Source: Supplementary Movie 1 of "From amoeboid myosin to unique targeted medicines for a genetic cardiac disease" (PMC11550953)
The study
The author recounts how basic work on the motor protein myosin led to cardiac drugs. An early part used the amoeba Dictyostelium discoideum, whose single myosin II heavy-chain gene can be knocked out and replaced by tagged or altered versions, to study what myosin II does in nonmuscle cells.

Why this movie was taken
It illustrates following myosin II in a living cell around the time of cell division. The cell lacks its own myosin II (myosin II-null) and expresses GFP-tagged myosin II from a plasmid. Green fluorescence reports GFP-myosin II; there is no second marker. Single panel, 63 frames of 104 by 95 pixels. The cell is stated to be about 5 µm in diameter. No clock or scale bar is visible in the two frames checked; frame interval, total duration and imaging details are not given.

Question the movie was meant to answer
How is myosin II distributed within the cell over the course of the recording, and does that distribution change as cell shape changes?

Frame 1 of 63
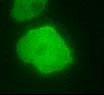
This Dictyostelium amoeba has no myosin II of its own and depends on the GFP-tagged version, so the signal maps the myosin II in the cell. From other work, two heavy chains and their light chains form each myosin II molecule, and the molecules assemble through their tails into bipolar filaments that pull on cortical actin. Heavy-chain phosphorylation disassembles the filaments, letting the cell move myosin between a soluble cytoplasmic pool and the cortex. In migrating cells, myosin II typically gathers at the rear cortex; in dividing cells, it concentrates at the equator and helps drive furrowing. Null cells in suspension fail to divide and become multinucleate. The movie asks where this pool goes as the cell changes shape.

For now, most of the myosin II appears dispersed through the cytoplasm: the signal fills the cell body, with at most slight enrichment along one stretch of edge and no equatorial band. A weakly dimmer central patch is probably the nucleus or spindle region excluding myosin. The outline is broad and angular, with a shallow indentation on one side but no paired furrow, so the cell has not visibly begun cleaving. Without a DNA or microtubule marker, interphase and early mitosis cannot be separated. The dimmer neighbour probably expresses less GFP-myosin or lies partly out of focus.

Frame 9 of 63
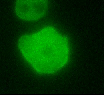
The cell is remodelling its edge without visibly recruiting myosin II to any one part of the cortex. The pointed corner opposite the dim side lobe withdraws early and becomes a blunt edge. The lobe itself then narrows and shifts toward the neighbour's side, so the old indentation straightens and a new shallow concavity forms on the lobe's other flank. This is probably actin-driven protrusion and local retraction, with cortical tension smoothing the outline. GFP-myosin II stays diffuse, and the slight edge enrichment seen at the start has not persisted, though a thin layer of cortical filaments could be hidden by the bright cytoplasmic pool.

The lobe's weaker signal fits a thin protrusion, or one with less myosin; without a volume marker these cannot be separated. The myosin-poor central patch persists and sits more centrally, still consistent with a nucleus or spindle region. The neighbour has rounded its edge and shows two dim areas, possibly two nuclei or vacuoles. Neither cell shows a furrow.

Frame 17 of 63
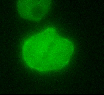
The cell swaps protrusions: it pulls in the dim lobe, rounds that flank, then pushes a new bulge from the opposite side. As the lobe retracts, GFP-myosin II forms a thin, faint rim along the withdrawn edge, about a tenth brighter than the cytoplasm beneath it, fitting filaments assembling on cortical actin and helping to tense or retract it. The rim fades by about frame 15, but a faint one is back on the same flank at frame 17, so recruitment there looks local and fluctuating rather than lost. The new bulge starts dimmer than the body and fills in, probably because thin, actin-rich protrusions hold little myosin until cytoplasm flows in. The corner facing the neighbour narrows to a knob.

The myosin-poor centre changes from a round patch to an oblique, two-part streak. This could be a mitotic spindle elongating or separating nuclei, but a deforming nucleus, vacuoles or a shift in focal plane would look similar. Neither an equatorial band nor a paired furrow is present. The neighbour briefly extends a small, faint protrusion toward this cell and withdraws it.

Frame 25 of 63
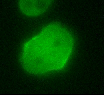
The cell is now probably in anaphase, moving myosin II to the future cleavage plane as its two ends pull apart. The oblique streak resolves into two myosin-poor patches that move apart, probably separating daughter nuclei with their spindle poles; this favours the mitotic reading over one deforming nucleus, though there is still no DNA marker.

GFP-myosin II brightens along two opposite stretches of cortex flanking the region between the patches. The flank facing the neighbour already carried a faint rim where the lobe withdrew, and it strengthens by frame 21; a rim appears on the flank away from the neighbour at about the same time and is the stronger one by frame 25. Over the same interval the cytoplasm at the two ends loses roughly a tenth to a fifth of its share of the cell's signal while the middle holds, fitting myosin leaving the polar regions, although thinning poles would look similar. The paired enrichment suggests filaments assembling at the equator. In other work, myosin II lacking its motor still reaches the Dictyostelium furrow, whereas myosin that cannot form filaments does not (PMC523230), so assembly matters for recruitment more than its own pulling.

Meanwhile, the knob broadens into one pole and the opposite pole bulges outward. Both have dim, soft edges, fitting thin, actin-driven protrusions with little cortical myosin. The myosin-rich flanks are mostly flattened, with shallow concavities beside them, so contraction may be starting, but no deep furrow has formed.

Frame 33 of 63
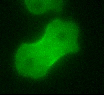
The cell has entered cytokinesis, constricting its equator while both ends pull outward. The two myosin-poor patches move to about 1.6 times their former separation, one into each lobe, strengthening the daughter-nuclei reading. The flank facing the neighbour becomes concave first; the opposite flank flattens, then curves inward, making a broad paired furrow that narrows the waist by roughly a third. That second flank nevertheless travels nearly twice as far inward across the field as its corner is drawn in, though a sideways shift of the whole cell contributes.

GFP-myosin II peaks early as a band on the second flank, then thins but persists as that flank bends inward. The facing flank's rim nearly disappears around frames 28–30 while it goes on indenting, then partly returns at the midpoint by frame 33, so local rim brightness does not simply track curvature. Myosin contraction probably combines with traction from the spreading, angular poles; in other work, null cells attached to a surface can divide without it (PMC5735089).

The whole midzone is brighter than the poles, fitting myosin on cortex above and below focus, although a thicker middle would look similar. The neighbour extends a faint protrusion.

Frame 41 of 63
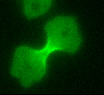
The cell is driving its furrow deep, and myosin II now concentrates strongly at the cleavage site. The waist shrinks to roughly a third of its earlier width, with much of the narrowing late in the interval. The flank away from the neighbour brightens first and bends into a sharp concavity; the facing flank, already indented, keeps a weak rim that strengthens only around frame 38. The two rims then meet in a bright neck, with arms reaching along the inner cortex of both daughters.

New filament recruitment probably combines with compaction of existing filaments as the ring's cortex shrinks, though two cortices blurring together in a thin neck would also raise the signal. The daughters' cytoplasm stays within a few percent of its earlier brightness, so there is little sign that the neck is drawing heavily on the soluble pool now; compaction may account for much of the rise.

The far daughter extends ragged, myosin-poor protrusions from its pole, and the putative nuclei move modestly farther apart, so outward traction probably still assists. The daughters remain connected.

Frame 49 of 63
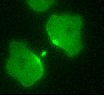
The dividing cell reduces its neck to a thin bridge and then apparently severs it, leaving each daughter with a myosin II-rich cap on its new rear. Bright and thick at first, the neck collapses to a thread within a couple of frames, much faster than the earlier furrowing. GFP-myosin II then sits mainly at the thread's two bases, while the thread itself stays dimmer. Filaments probably retract with the furrow cortex into each daughter, though a thread this thin would also hold little fluorescence.

As the daughters separate, the bridge stretches, and its material condenses into a bright bead now visibly detached from the daughter nearer the neighbour and very close to the other. Traction from newly extended, myosin-poor corners probably pulls the bridge apart, with contraction or surface tension gathering the remnant. A faint tether could remain undetected, so complete abscission is likely rather than proven. The neighbour withdraws, so it gives no sign of helping the separation.

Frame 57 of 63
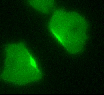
The daughters finish separating and crawl apart, each with myosin II at its new rear. The far daughter takes back the bridge remnant: the bead disappears from the gap by the next frame as that daughter's rear cap thickens and brightens. Such speed suggests recoil along a tether too faint to see, so the bridge probably broke first beside the other daughter. The gap then stays empty as it widens, strengthening the case for complete abscission.

The two caps differ in form more than in amount. The far daughter's cap jumps to more than twice its earlier excess over the cytoplasm by frames 52–54, probably because it includes the remnant's myosin, then declines while staying compact. The other daughter's cap lengthens to roughly twice its first length as a thin strip; its peak holds and its total excess rises, so the filaments are spreading or being recruited along the flattening cortex rather than simply disassembling. By frame 57 the two caps hold similar amounts, although the brightest part of the far cap is clipped and may be underestimated.

Both rear edges straighten, fitting cortical tension, while broad, myosin-poor margins advance on the opposite sides. The furrow's myosin thus appears to become the rear cortex of migrating cells. Late on, the neighbour and the nearer daughter extend toward each other.

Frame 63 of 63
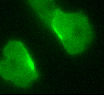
Both daughters keep myosin II polarised to the cortex inherited from the furrow, now behaving as a rear. In the far daughter, the compact patch stretches into a longer, tapered strip and gains signal again, probably as filaments spread along the cortex while new ones join. That rear edge draws slightly forward while the front splits into two myosin-poor lobes around a deepening notch. The nearer daughter's strip hardly moves as its opposite margin advances. It thins and weakens through about frame 61, then is longer and brighter again at frame 63, so its filaments probably turn over with the soluble pool rather than being lost for good.

The neighbour reaches the nearer daughter and apparently touches or overlaps it; a myosin-rich edge shows beside the contact for a single frame, without building into a lasting rim. Their merged signals do not show fusion.

Overall, myosin II goes from diffuse to equatorial, then to the neck and daughter rears, tracking the changes in shape; the movie alone cannot prove that it drives them.

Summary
Myosin II shuttles between a soluble pool and bipolar filaments that, in other work, pull on cortical actin. Because this Dictyostelium cell relies on GFP-tagged myosin II, the signal follows its working pool. The frame interval is unknown and frames 19 and 23 repeat the ones before them, so times are frame numbers and only approximate.

In frames 1–17 the myosin is mostly diffuse, apart from a faint, fluctuating rim where a lobe retracts. By frame 25 two myosin-poor patches, probably daughter nuclei, have separated, the cytoplasm at the poles has dimmed, and myosin lines the opposite flanks between them. By frame 33 a broad paired furrow has formed while the poles spread, and by frame 41 myosin fills a narrow neck. The neck collapses to a thread and apparently breaks by frame 49, leaving myosin-rich caps and a bead, which the far daughter takes back just afterward. Through frame 63 the daughters crawl apart with myosin at their rears and myosin-poor margins leading. Equatorial contraction and polar traction probably act together; in other work, Dictyostelium cells kept off a surface form a furrow but fail to complete abscission (PMC5735089).

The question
The movie answers the distribution question clearly for large-scale patterns. Myosin II is nearly uniform while the cell is undivided (frames 1–17), lines the equatorial flanks (from about 21, through 33), concentrates in the neck (41), and ends on the facing cortex of both daughters (49–63). The distribution therefore changes with shape, and the first lasting paired enrichment (by 21–25) precedes the deep furrow.

The match is imperfect: one flank kept indenting while its rim nearly vanished for a few frames (28–30), and early protrusions changed without strong recruitment. Whether myosin causes the shape changes is not answered, because there is no null or motor-dead comparison. Thickness, focus, frame-to-frame brightness changes and clipping of the brightest spots also limit reading brightness as concentration.

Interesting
First, the two furrow flanks act out of step. The facing flank becomes concave first although its rim fades temporarily (28–30), while the other holds a myosin band before bending. The banded flank still moves farther inward across the field, so the asymmetry is firm for curvature but not for how much each flank contributes, because the whole cell shifts sideways. Local curvature may depend on polar traction or cortical stiffness as well as myosin amount. Volumetric imaging with an actin marker, in wild-type and motor-dead myosin cells, would test it.

Second, furrow myosin appears to become each daughter's rear (49–63), so division might set the first direction of crawling. The position is clear; inheritance of the same filaments is uncertain, and one cap weakens and recovers, which suggests exchange. Photoconverting furrow myosin before separation would show whether filaments persist, and local optogenetic disassembly whether they set direction.

Third, the bridge seems to break beside one daughter, and the other recovers the bead (49–50). Its cap is larger for a few frames, but the two are similar by frame 57, so the inherited inequality may be brief. This is likely, but from one division. Imaging many divisions with a membrane marker would show whether severing is usually one-sided and whether the remnant affects migration.

